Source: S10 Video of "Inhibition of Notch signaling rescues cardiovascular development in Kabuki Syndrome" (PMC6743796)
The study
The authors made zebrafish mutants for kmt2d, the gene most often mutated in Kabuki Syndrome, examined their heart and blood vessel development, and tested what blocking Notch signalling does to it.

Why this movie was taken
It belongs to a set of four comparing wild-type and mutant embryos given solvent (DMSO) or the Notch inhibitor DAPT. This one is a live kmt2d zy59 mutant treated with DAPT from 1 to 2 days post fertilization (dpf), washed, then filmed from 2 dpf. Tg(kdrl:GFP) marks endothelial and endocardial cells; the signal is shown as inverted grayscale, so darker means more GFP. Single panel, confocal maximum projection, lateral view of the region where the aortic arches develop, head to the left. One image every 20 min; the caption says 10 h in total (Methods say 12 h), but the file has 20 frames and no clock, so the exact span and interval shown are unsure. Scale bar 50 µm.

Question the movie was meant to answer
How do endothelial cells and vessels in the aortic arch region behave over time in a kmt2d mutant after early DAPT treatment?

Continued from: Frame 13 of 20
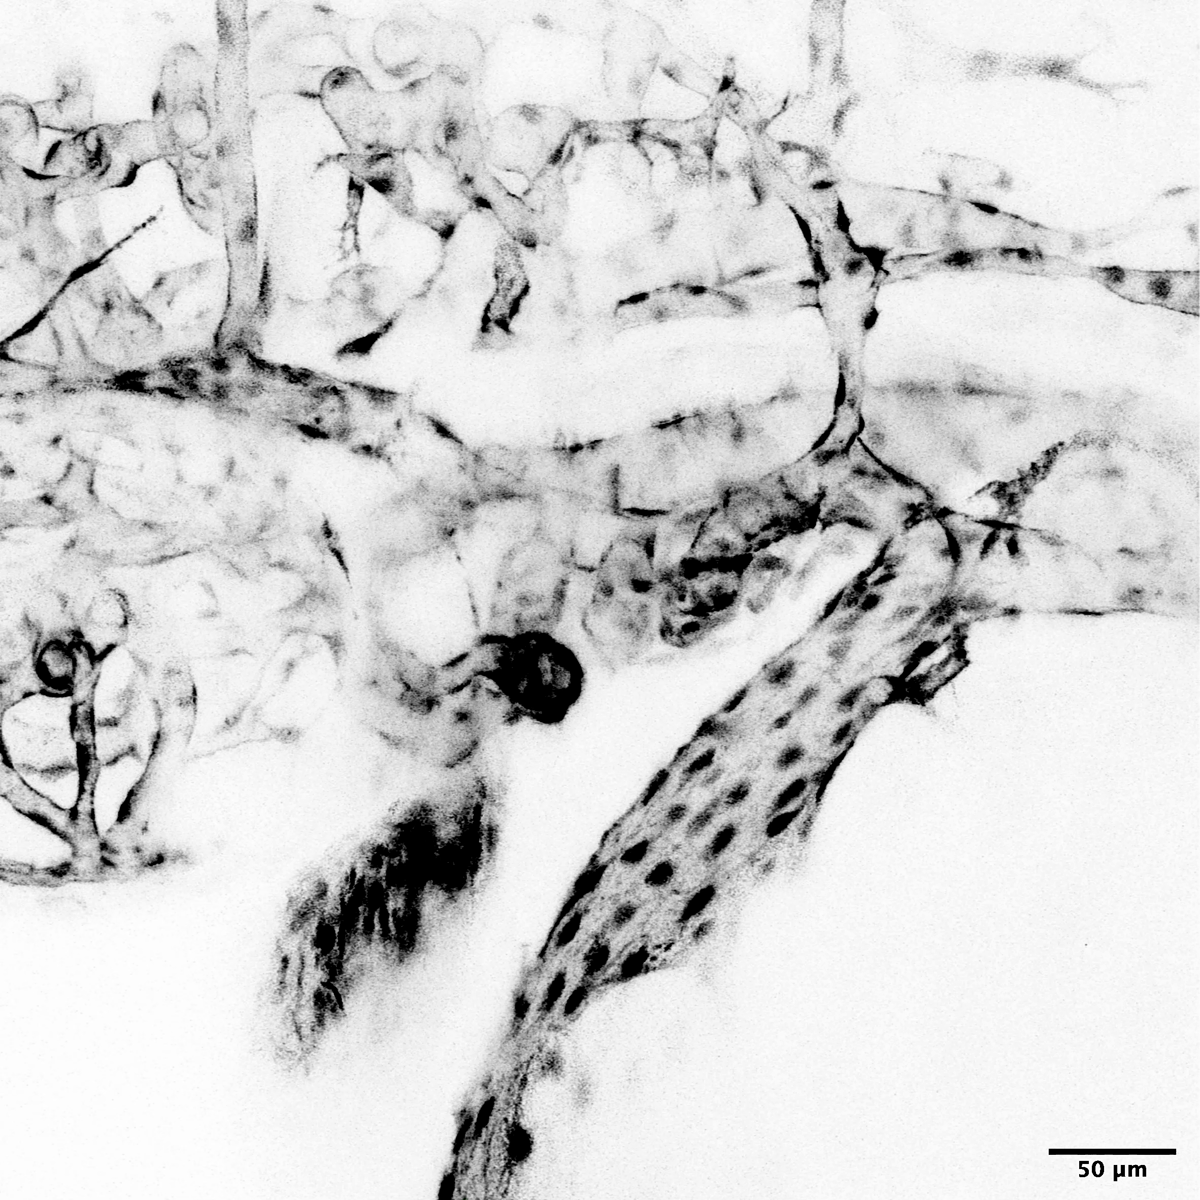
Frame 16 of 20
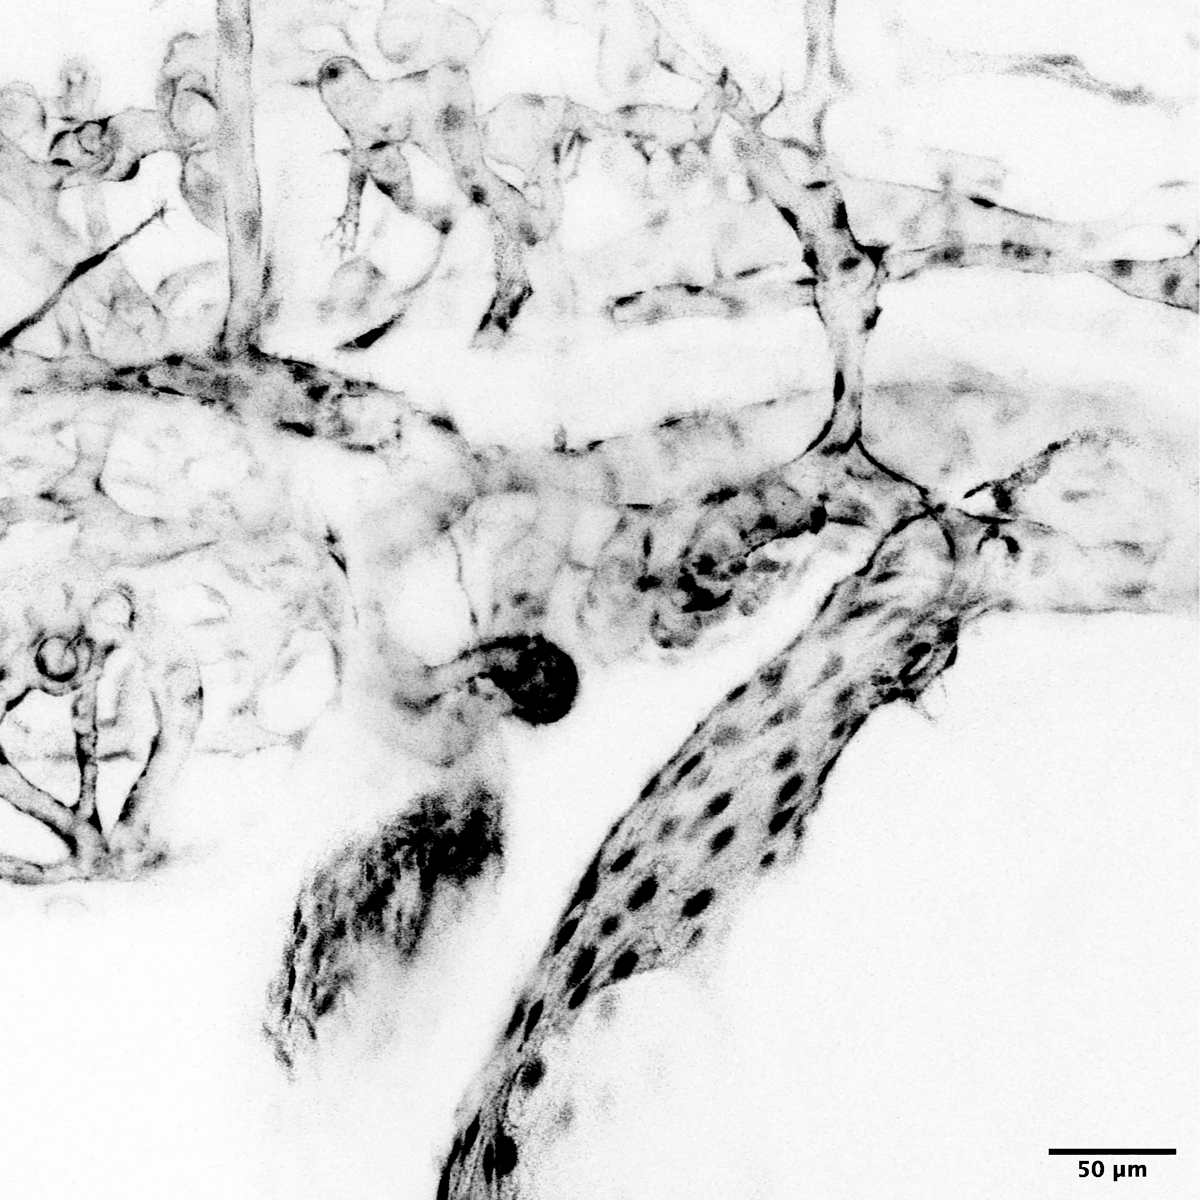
The arch mass is building a more tube-like neck. The two strands on its anterior side now look like opposite walls joined by weaker GFP endothelium, with the dorsal wall curving smoothly into the mass. The arrangement grows more continuous step by step, so it favours a forming tube over two separate strands. The neck points toward the ventral end of the presumed first arch artery, which fits an opercular artery budding from it. The rounded mass barely moves, and its internal pockets become smaller and less distinct. Its cells may be closing around the cavity, or the mass may be turning; neither an open path through it nor blood flow is shown.

In the presumed common cardinal vein, migration stays slow and patchy. Several central nuclei and some near the narrowing front advance roughly 7–9 µm, while most others, including those at the posterior margin, move only 1–4 µm. Different cells therefore advance at different times within a continuous sheet. The loop on the posterior wall continues to close against the vein, its gap now almost gone.

The new strand joining the head cell to the vessel above it persists, so it is a stable contact over this interval, and the branched sprout beside it holds its length.

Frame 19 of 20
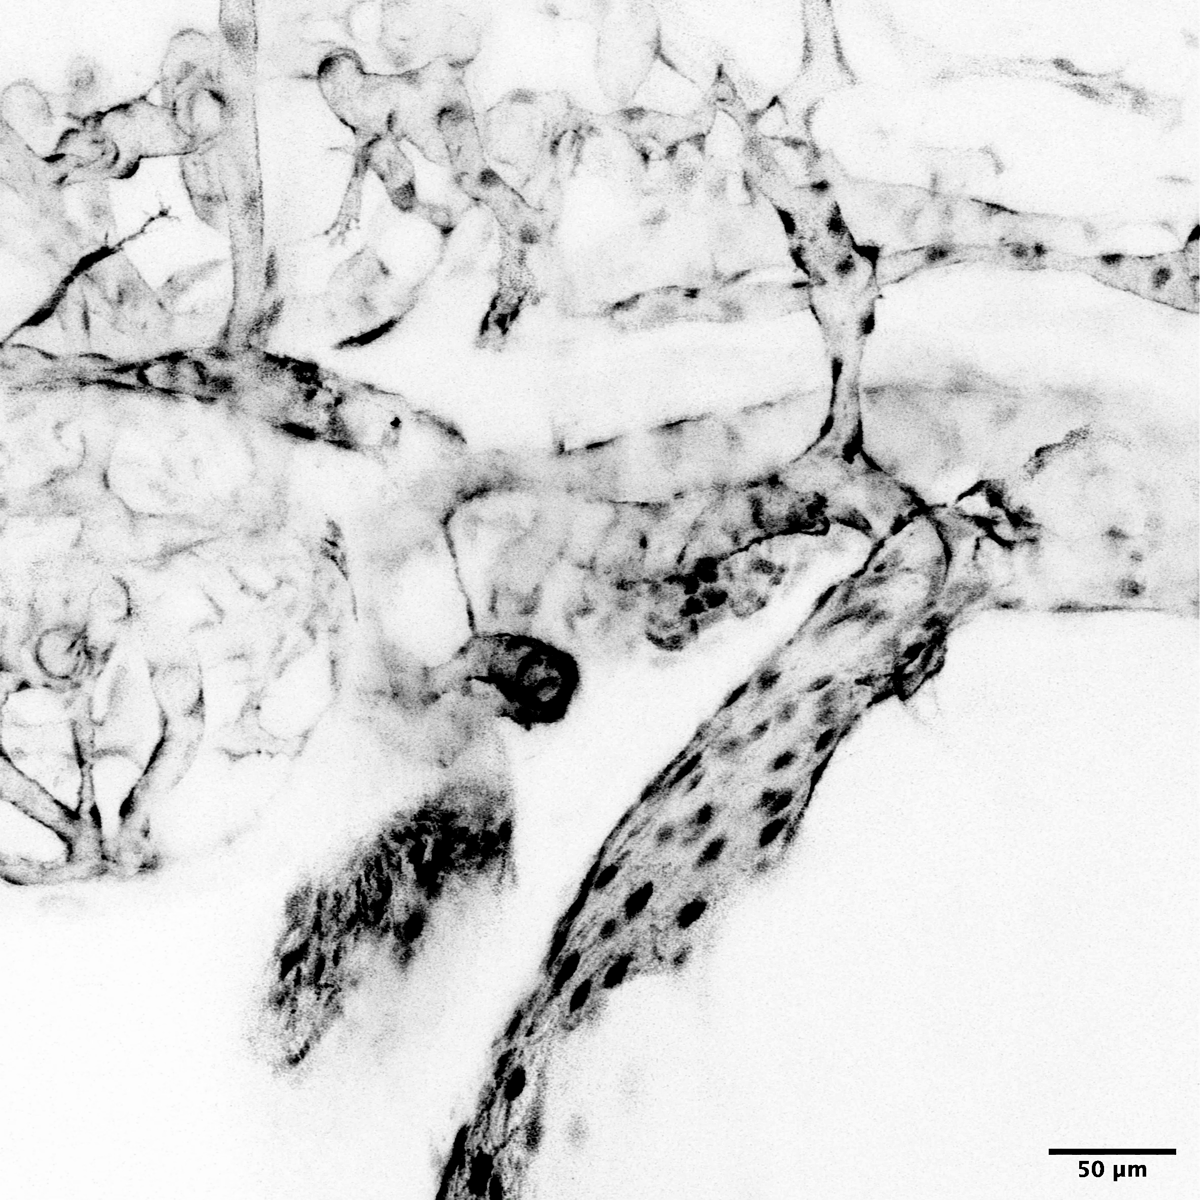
The arch mass is opening again inside. The internal pockets return step by step, and a strongly kdrl:GFP-positive inner ring now surrounds one of them within the outer rim. The neck beside the mass also broadens between two distinct walls. Together these favour endothelial cells arranging around a lumen, though a turning mass could expose the same cavities. The thin dorsal strand still meets the mass where the neck begins and stands out more clearly, but nearby dorsal vessels sharpen too, so better focus could explain that. The strand shows no lumen, the mass barely enlarges, and no blood flow is shown.

The segments behind the mass, probably posterior arches, still show no open tube. Their GFP-rich cells change arrangement at every step and several now gather as rounded cells below the dorsal vessels, as rounding endothelium or blood progenitors might.

Most nuclei of the presumed common cardinal vein advance only 1–4 µm, but a few near the narrowing front and in the centre cover 7–10 µm. Behind the vein, a curved strand, probably near the fin bud, separates from the cells at its base. The anterior head sprout ends in fine branches, probably filopodia, suggesting its tip is still exploring.

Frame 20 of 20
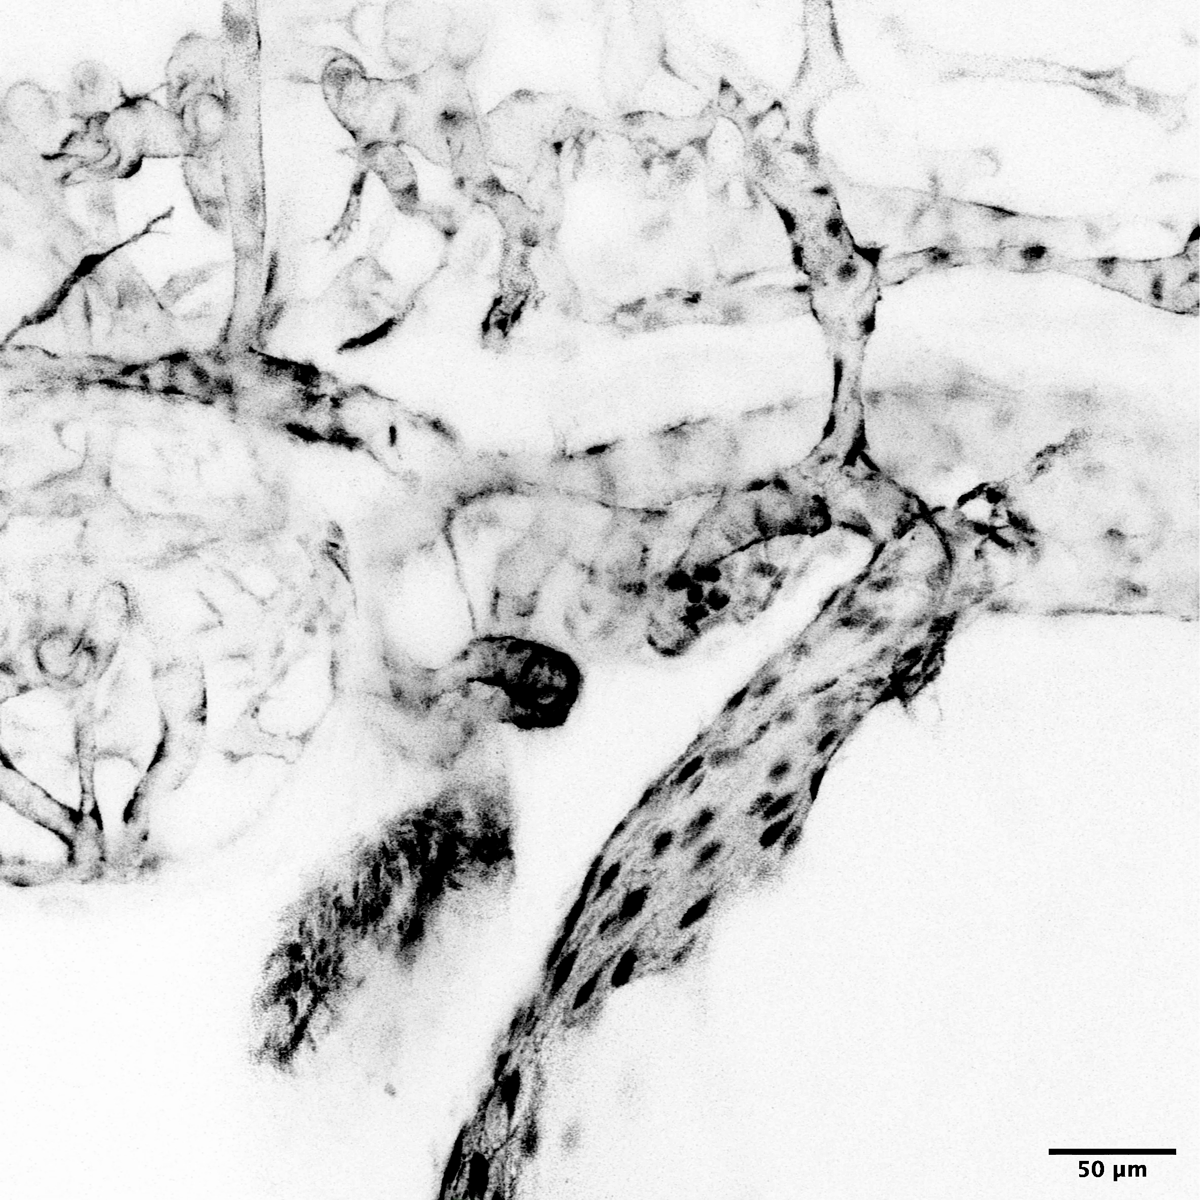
The arch mass keeps its rim and neck but still has no proven through-lumen as the movie ends. The neck persists as two walls around weaker GFP and runs anteriorly into fainter endothelium, probably the base of the first arch artery, which supports a forming opercular artery. The inner ring looks less crisp, but the weaker area inside the mass stays about as large, so the cavity persists while endothelial cells shift around it or the mass turns slightly. The dorsal strand stays attached and thin, which weakens the idea that the link was a chance alignment.

The vein keeps its slow pace: most nuclei move about 0–5 µm, typically 1 µm along the vessel, little beyond drift. Several now look longer and narrower along the vessel, probably from stretching. The anterior head sprout loses most of its fine tip branches, consistent with filopodial retraction, though a focus shift could hide them.

Overall, endothelium remains motile after DAPT washout, while the arch region remodels without a visibly perfused new vessel. A companion movie shows four open arch tubes where this embryo has only faint segments, but single embryos, not exactly matched in stage or view, cannot assign the difference to mutation or drug.

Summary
Endothelial cells build embryonic vessels by migrating, sprouting and opening lumens, which the heartbeat then perfuses. At 20 min per frame the movie spans about 6.3 h; if it covers 10 h, times are about 1.6-fold later. At the start, head vessels and the presumed common cardinal vein were already open, while a compact, strongly kdrl:GFP-positive mass lay behind the presumed first arch artery, tied dorsally by a thin strand. It is probably the budding opercular artery. Vein cells advanced ventrally within a continuous sheet at nearly 3 µm or more per frame until about 1.7 h (frame 6), then slowed to about 1 µm or less from 2.7 h (frame 9) onward, with a few cells still faster. By 2.7–3 h (frames 9–10) the mass had a GFP-rich rim around weaker pockets, which later came and went. By 5 h (frame 16) it had a tube-like neck, which persisted. Its dorsal strand stayed thin. Two head sprouts lengthened, and a new strand bridged two head structures from about 3.7–4 h (frames 12–13). The changing endocardial pattern is consistent with a beating heart.

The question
The movie answers the question partly. Endothelium in this DAPT-treated mutant remains motile after washout: the vein migrates collectively, mostly in frames 1–8, and head vessels sprout (frames 3–13). The mass remodels from a compact clump (frame 1) to a rimmed, hollowed body (frame 10) with a two-walled neck (frames 16–20), which favours slow lumen formation. Turning, focus or slight dimming of its saturated signal could explain some of this, and neither a continuous lumen nor blood flow is shown. The faint segments behind it, probably arches 3–6, never become evident open tubes, although one companion movie shows four such tubes and other work puts arch 5 as a tube by 60 h (PMC10114070). One embryo, not exactly matched in stage or view, cannot show whether this is delayed, rescued or abnormal, or separate mutation from drug.

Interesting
1. A slender posterior trunk vessel widens from about 10 to about 20 µm (frames 1–20) and its narrow junction opens by frame 13, while the arch strand stays thin. Lumen expansion may therefore be limited locally in the arch region, not throughout the embryo. I am confident in the widening, but not in the cause. Imaging labelled red cells or injected dye alongside GFP would test perfusion.

2. An isolated head cell sends a process dorsally (frames 8–10) and is joined by a thin strand to the vessel above it from frames 12–13 to the end. This may be a new anastomosis, made despite the earlier Notch block. Confidence is moderate: the strand builds up stepwise and lasts, but a junction is not seen. Individual z-slices and a junction marker such as VE-cadherin would show whether the cells join.

3. Rounded, strongly kdrl:GFP-positive cells, about 7 µm across, appear among the presumed posterior arches (frame 12) and form a cluster of about five by frame 20. They could be rounding endothelial cells or blood progenitors, and the wild-type movie shows small rounded cells there too. Confidence in their identity is low; a blood-progenitor reporter and a cell-death stain would tell them apart.

4. The curved strand behind the cardinal vein, probably near the fin bud, becomes beaded and shorter and has separated from its base by frame 18, while cells gather at that base. It may be regressing, with cells moving back toward the vein. Confidence is low; photoconverting those cells, with a cell-death reporter, would separate migration, death and loss of focus.

